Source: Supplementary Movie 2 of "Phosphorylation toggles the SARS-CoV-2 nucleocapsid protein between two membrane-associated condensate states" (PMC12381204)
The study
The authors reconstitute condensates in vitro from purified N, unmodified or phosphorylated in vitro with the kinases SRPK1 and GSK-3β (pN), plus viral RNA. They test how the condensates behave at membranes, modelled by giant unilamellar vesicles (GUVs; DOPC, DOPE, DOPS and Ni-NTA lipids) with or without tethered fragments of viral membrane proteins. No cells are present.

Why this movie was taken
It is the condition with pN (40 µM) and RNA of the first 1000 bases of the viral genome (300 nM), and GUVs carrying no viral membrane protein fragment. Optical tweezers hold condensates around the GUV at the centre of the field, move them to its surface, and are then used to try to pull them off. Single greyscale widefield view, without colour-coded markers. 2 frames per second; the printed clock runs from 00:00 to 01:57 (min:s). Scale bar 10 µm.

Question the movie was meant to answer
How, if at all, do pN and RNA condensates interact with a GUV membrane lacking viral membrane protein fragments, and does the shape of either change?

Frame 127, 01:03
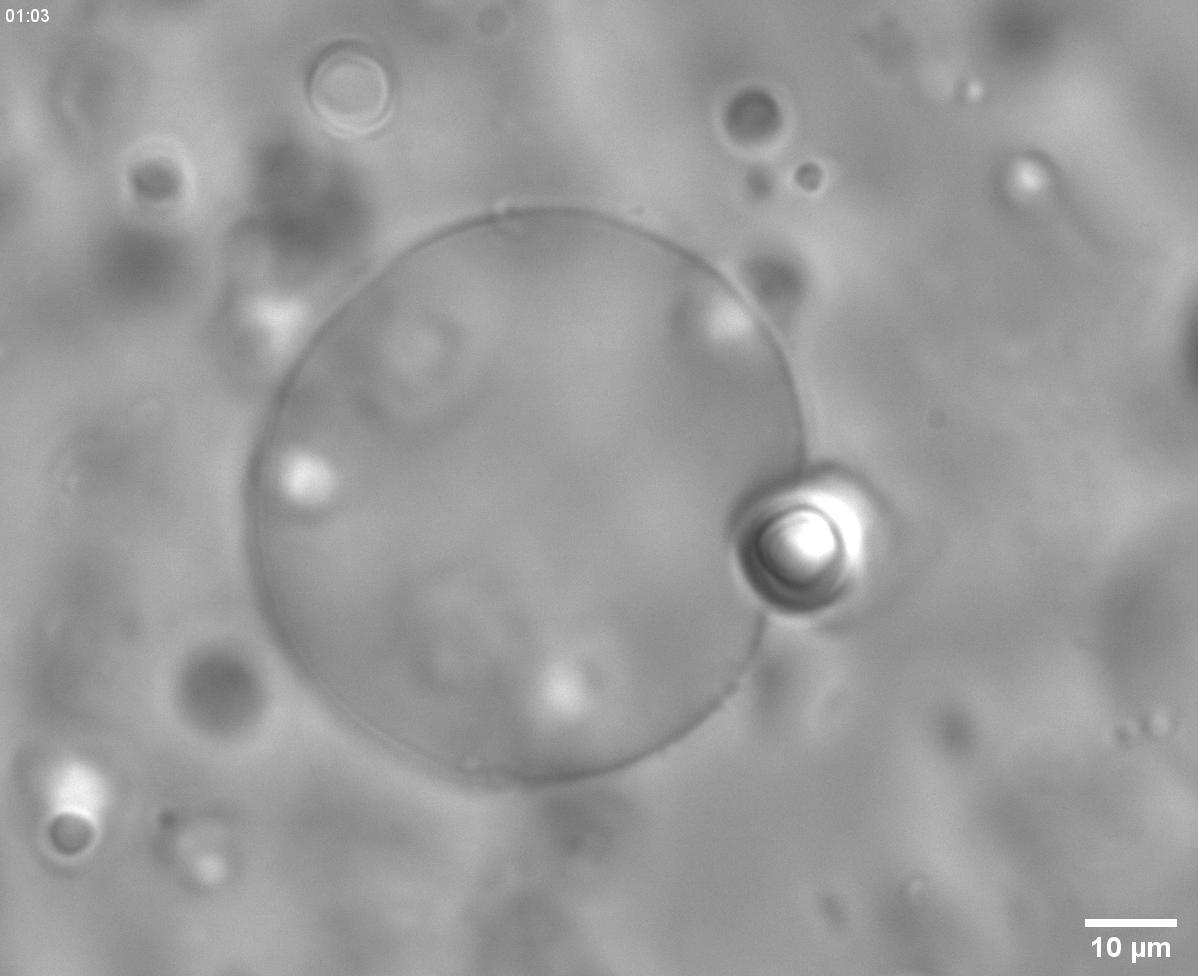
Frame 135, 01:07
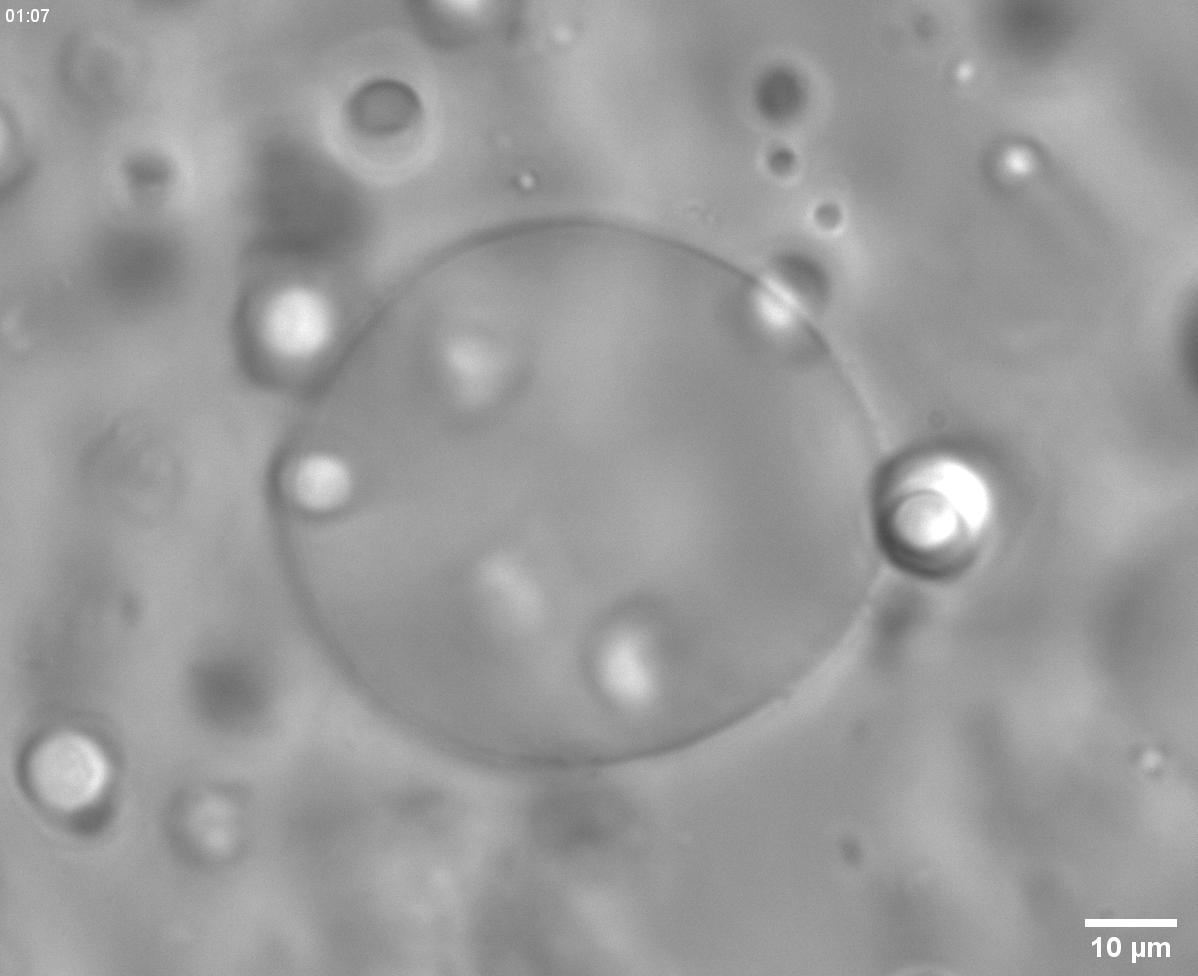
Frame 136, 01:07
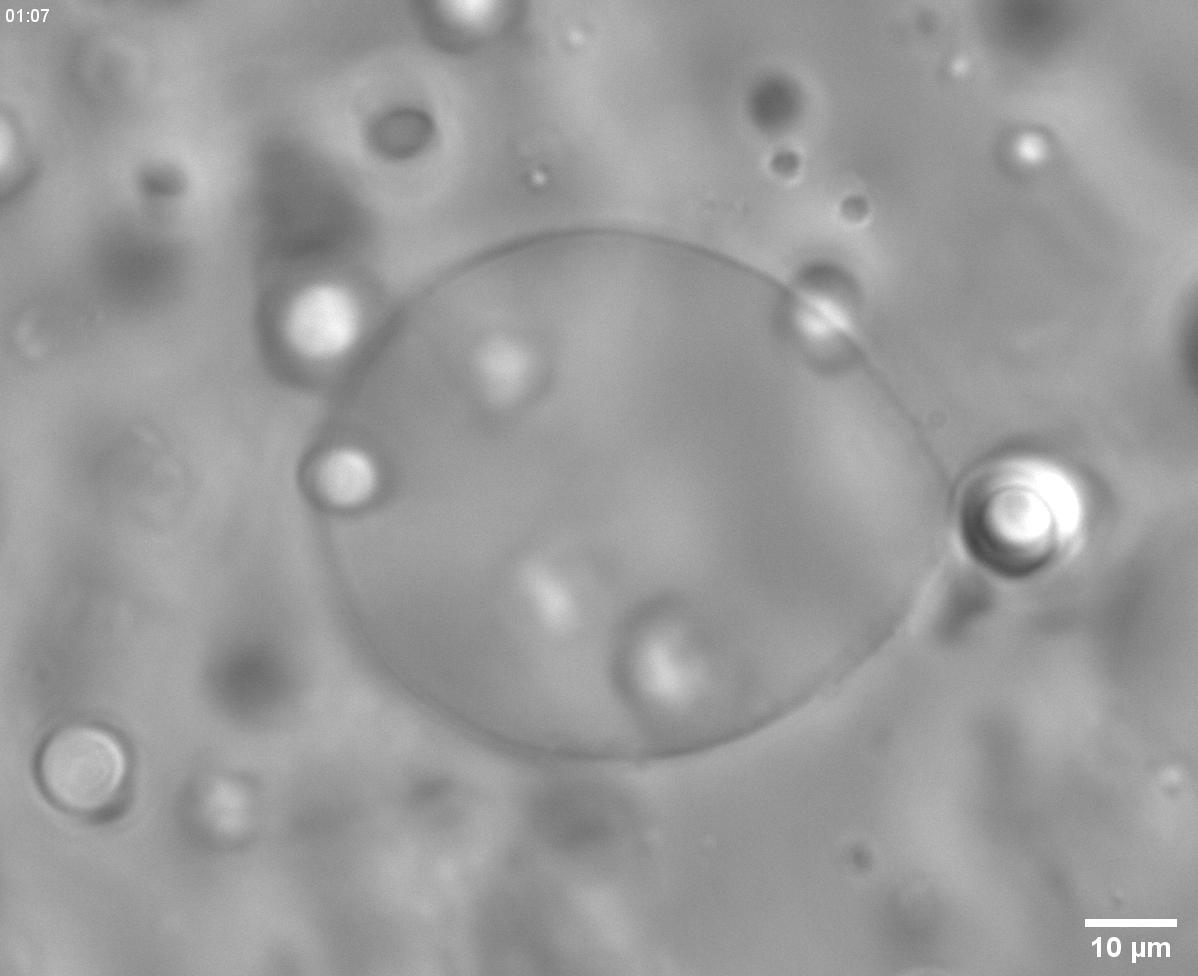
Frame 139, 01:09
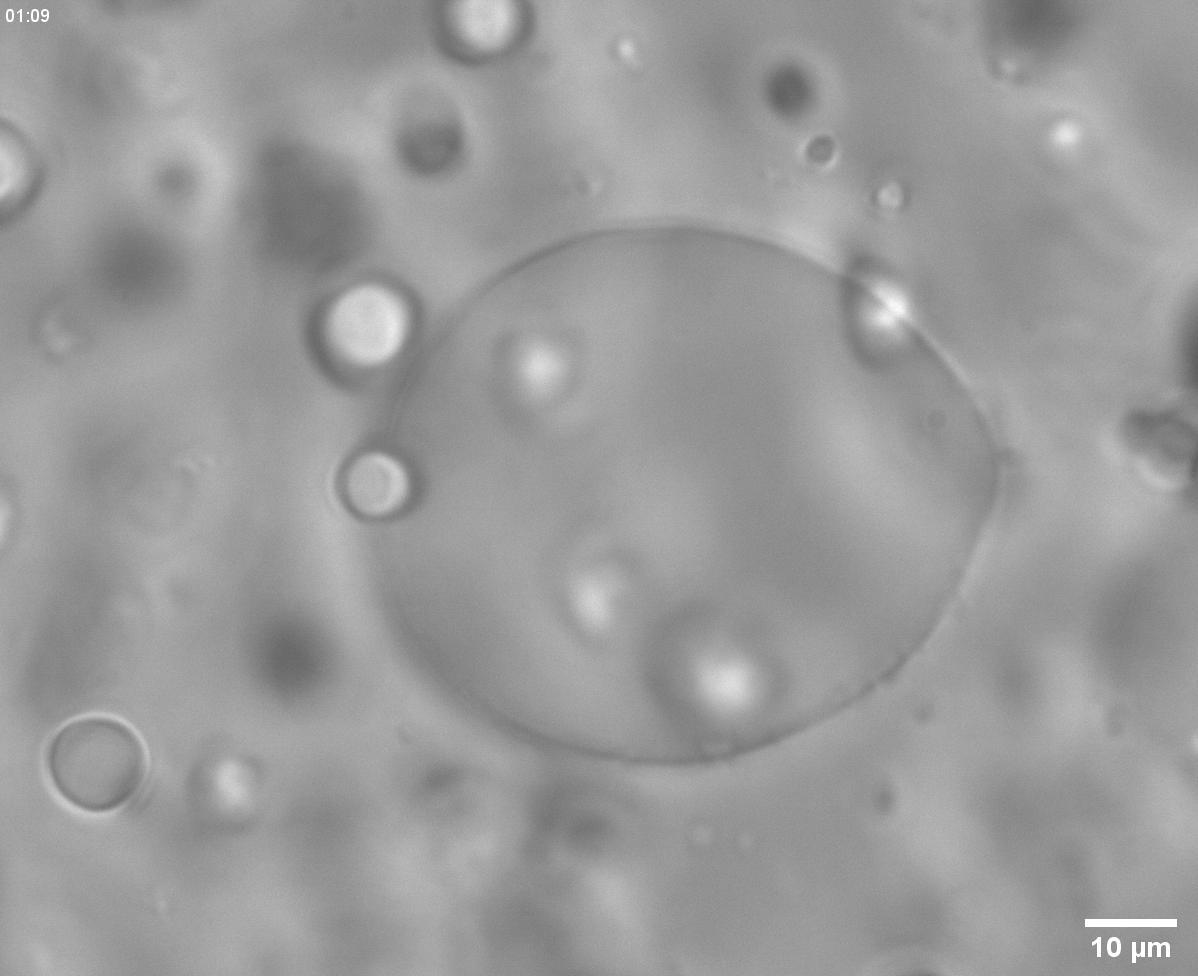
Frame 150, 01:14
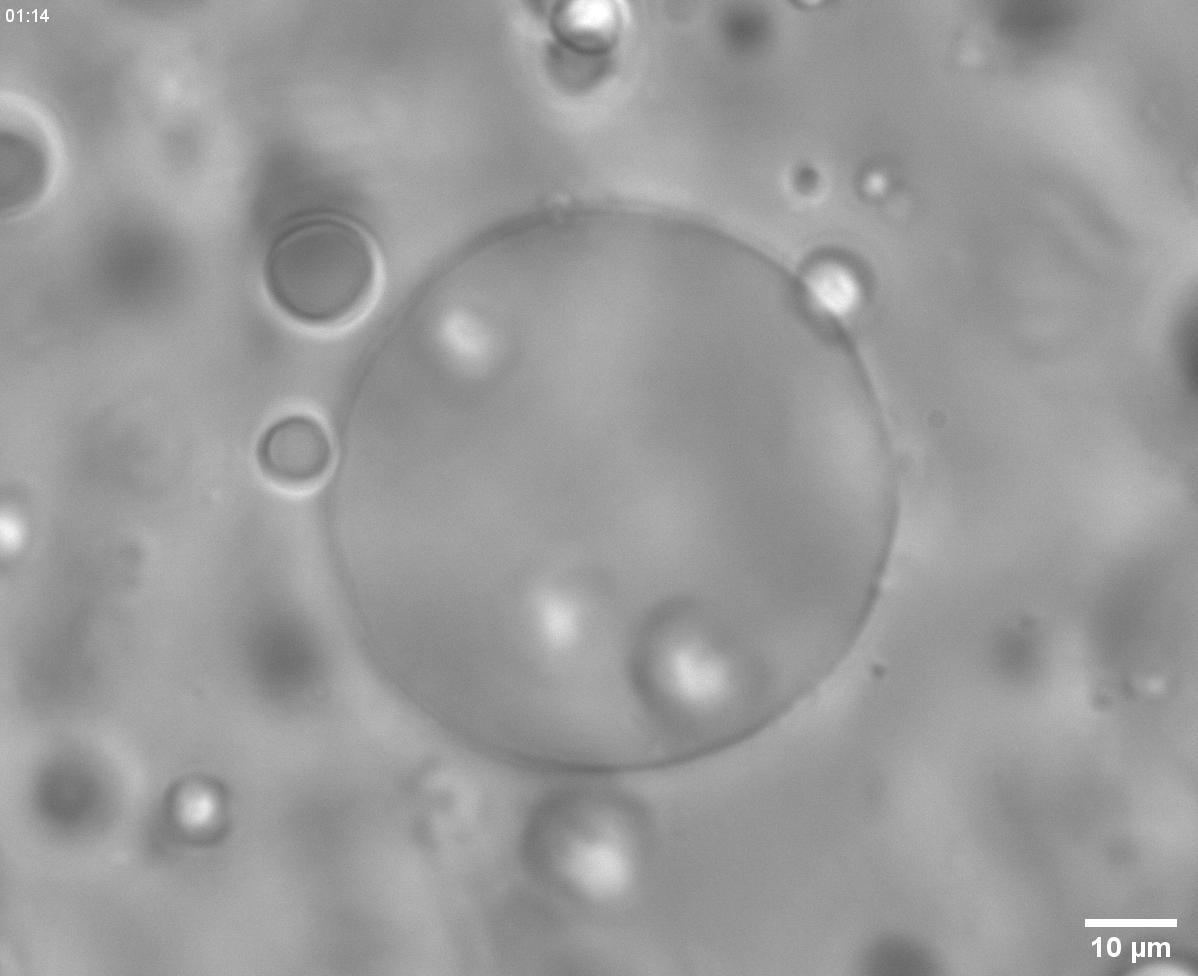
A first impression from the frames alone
A conical membrane tip outlives visible separation, with a trailing dark body and a smudge that retracts with the tip. Seen: the pole sharpens into a cone by frame 136, keeps advancing about 5 µm after a gap opens, and is still pointed at 01:09 with the droplet out of view. A dark ragged body lies between tip and droplet, and a faint smudge then travels back with the retracting rim. Established: a localized pull makes a cone, and membrane nanotubes are usually far thinner than the optical resolution, so unlabelled widefield can easily miss one. Inference: a hidden tether or a thread of sticky condensate may have held the tip briefly and then failed, which would be real though weak adhesion. Wake suction acting through a swept-along droplet is the main alternative. It also means that 'no visible tether' elsewhere in the notes is weak evidence against tethers.

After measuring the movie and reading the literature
Vesicle stays pointed after droplet pulls away
In one of 13 pulls examined, an artificial membrane sac stayed drawn into a blunt point for about 1.5 seconds after a visible gap opened behind a departing viral protein droplet; moving water is the likelier cause, but a thread too thin to see was not tested and cannot be ruled out.

Tests that would settle the cause could not be run: no inert bead at matched speed, no labelled lipid or pN, no force trace. What follows separates what is seen from what is inferred.

Seen. A giant vesicle is pressed by a large laser-held pN-RNA droplet for about 5 s, then the droplet is dragged away. The vesicle stretches to a semi-axis ratio of 1.13 with the droplet edge still at the pole (frame 136), stays at 1.12-1.14 through three frames with an open gap, and is 1.06 one frame later. This multi-frame cone occurs in 1 of 13 withdrawals examined; a pole distorted with some gap occurs in 4 of 13. The dark body and smudge are present. Two corrections to the first reader: the 4.8 µm tip advance is the vesicle moving as a whole (centre 5.9 µm), while the pole's protrusion shrank from 4.9 to 3.1 µm; and the tip is already blunting by 139.

Inferred. Moving water is my best guess, at 50%. Four of five tracked objects not visibly attached move the same way, by unequal amounts, while camera dust stays fixed. In the one fast approach measured, the rim flattens before visible contact. Smaller droplets also leave a distorted pole across a gap. In the preceding pull the shape relaxed as the droplet stopped.

Against that reading: elongation does not decline as the gap widens and then vanishes in one frame, as a failing tether would look. The fast pull at 36-37 shows no cone. A rough Stokes estimate fits vesicle speed in 137-139 but is about half the measured speed in 136. A fifth tracked patch moves the opposite way, though it is defocused. Residue marks the pole after the two hard pulls, but membrane rings were already on the rim. Movies 1 and 6 show no such cone, untraced. A transient attachment gets 38%; the thread search found nothing but was uncalibrated.

The source paper calls this condition 'no interaction', and its legend says the GUV is not deformed, which fails for this pull. Fig. 2 shows stills without the cone; Methods make vesicles slack. The nearest opened precedent is lemon-shaped liposomes under laser-tweezer force. What remains new is one cone that outlasts visible separation, cause unproven. For this movie, deformation on a fast pull does not show binding, and an unseen tether does not show its absence.

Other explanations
1. Transient weak adhesion (nanotube or condensate thread) that held the pole and failed between 139 and 140: about 38%. For: plateau and one-frame release in 1 of 13 pulls; most pointed pole of the movie (137-138); pole residue after both hard pulls by the large stacked droplet (118, 136) but little at 104; about 5 s of pressed contact before the focal pull (123-133); GUV speed above my wake estimate at 136; no cone in the fast pull 36-37. Against: no visible thread (weak, uncalibrated); pole excess already falling 4.9 to 3.1 µm; unattached objects move too; distortion with smaller droplets. Tether and wake may act together.
2. Optical effects (trap light on the GUV or captured material, lensing): about 10%. For: stacked and defocused material follows the trap. Against: lensing cannot bend the rim in 139 with the droplet out of view.
3. Stage or focus change: about 2%. Displacements unequal, dust fixed, semi-axis ratio 1.14.
Smudge alone: lipid debris already on the rim (small rings, 100-118) or deposited condensate; not decidable without label.

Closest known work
Nearest: PMC4384090 (opened in passages): laser-tweezer beads with no specific lipid interaction push liposomes into lemon shapes, then a tube forms or the bead escapes and the liposome rounds up. Same: local force makes a pointed vesicle that recovers. Left as new: an outward cone on withdrawal that lasts across a visible gap, in 1 pull, cause unproven.
PMC12381204 (source, opened in passages): same movie, reported as no interaction and no deformation.
PMC9813155 (opened in passages): trapped particles pushed into GUVs; drag rises slightly just before contact, attributed to probable hydrodynamic coupling; a tube remains after uptake. Differs: inward, inert particle.
PMC10203268 (opened in passages): condensate-GUV wetting from dewetting to complete; charged lipids move glycinin toward dewetting. Differs: other protein, no pull-off in the passages read.
PMC7820290, PMC8832490, PMC11187966: search openings only; N condensates with M, motor-pulled nanotubes, condensate engulfment.

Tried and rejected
- Corrected on checking: contact before the focal pull is about 5 s (123-133), not 8-9 s as I first wrote.
- First rim trace caught the left-hand condensate at 138-139 and inflated width; mode-2 in a check may share this for the focal frames, so the focal numbers come from fits excluding that sector.
- Simple stage drift: rejected.
- Tip growth after separation: rejected, it is translation.
- Thread profile: no line, no positive control, halo-limited.
- Wake scaling with speed and size: not tested; the fast pull 36-37 without a cone counts against a simple version.
- Movie 5 as positive control: droplets stay on the GUV and the rim is drawn toward them, but no pull-off; decoded every second frame.
- Movie 1: small GUV and droplet, no obvious cone; weak control. Movie 6: large pN droplets leave a round rim in the sheets viewed; speeds not measured. Both could be read as against a general wake effect.

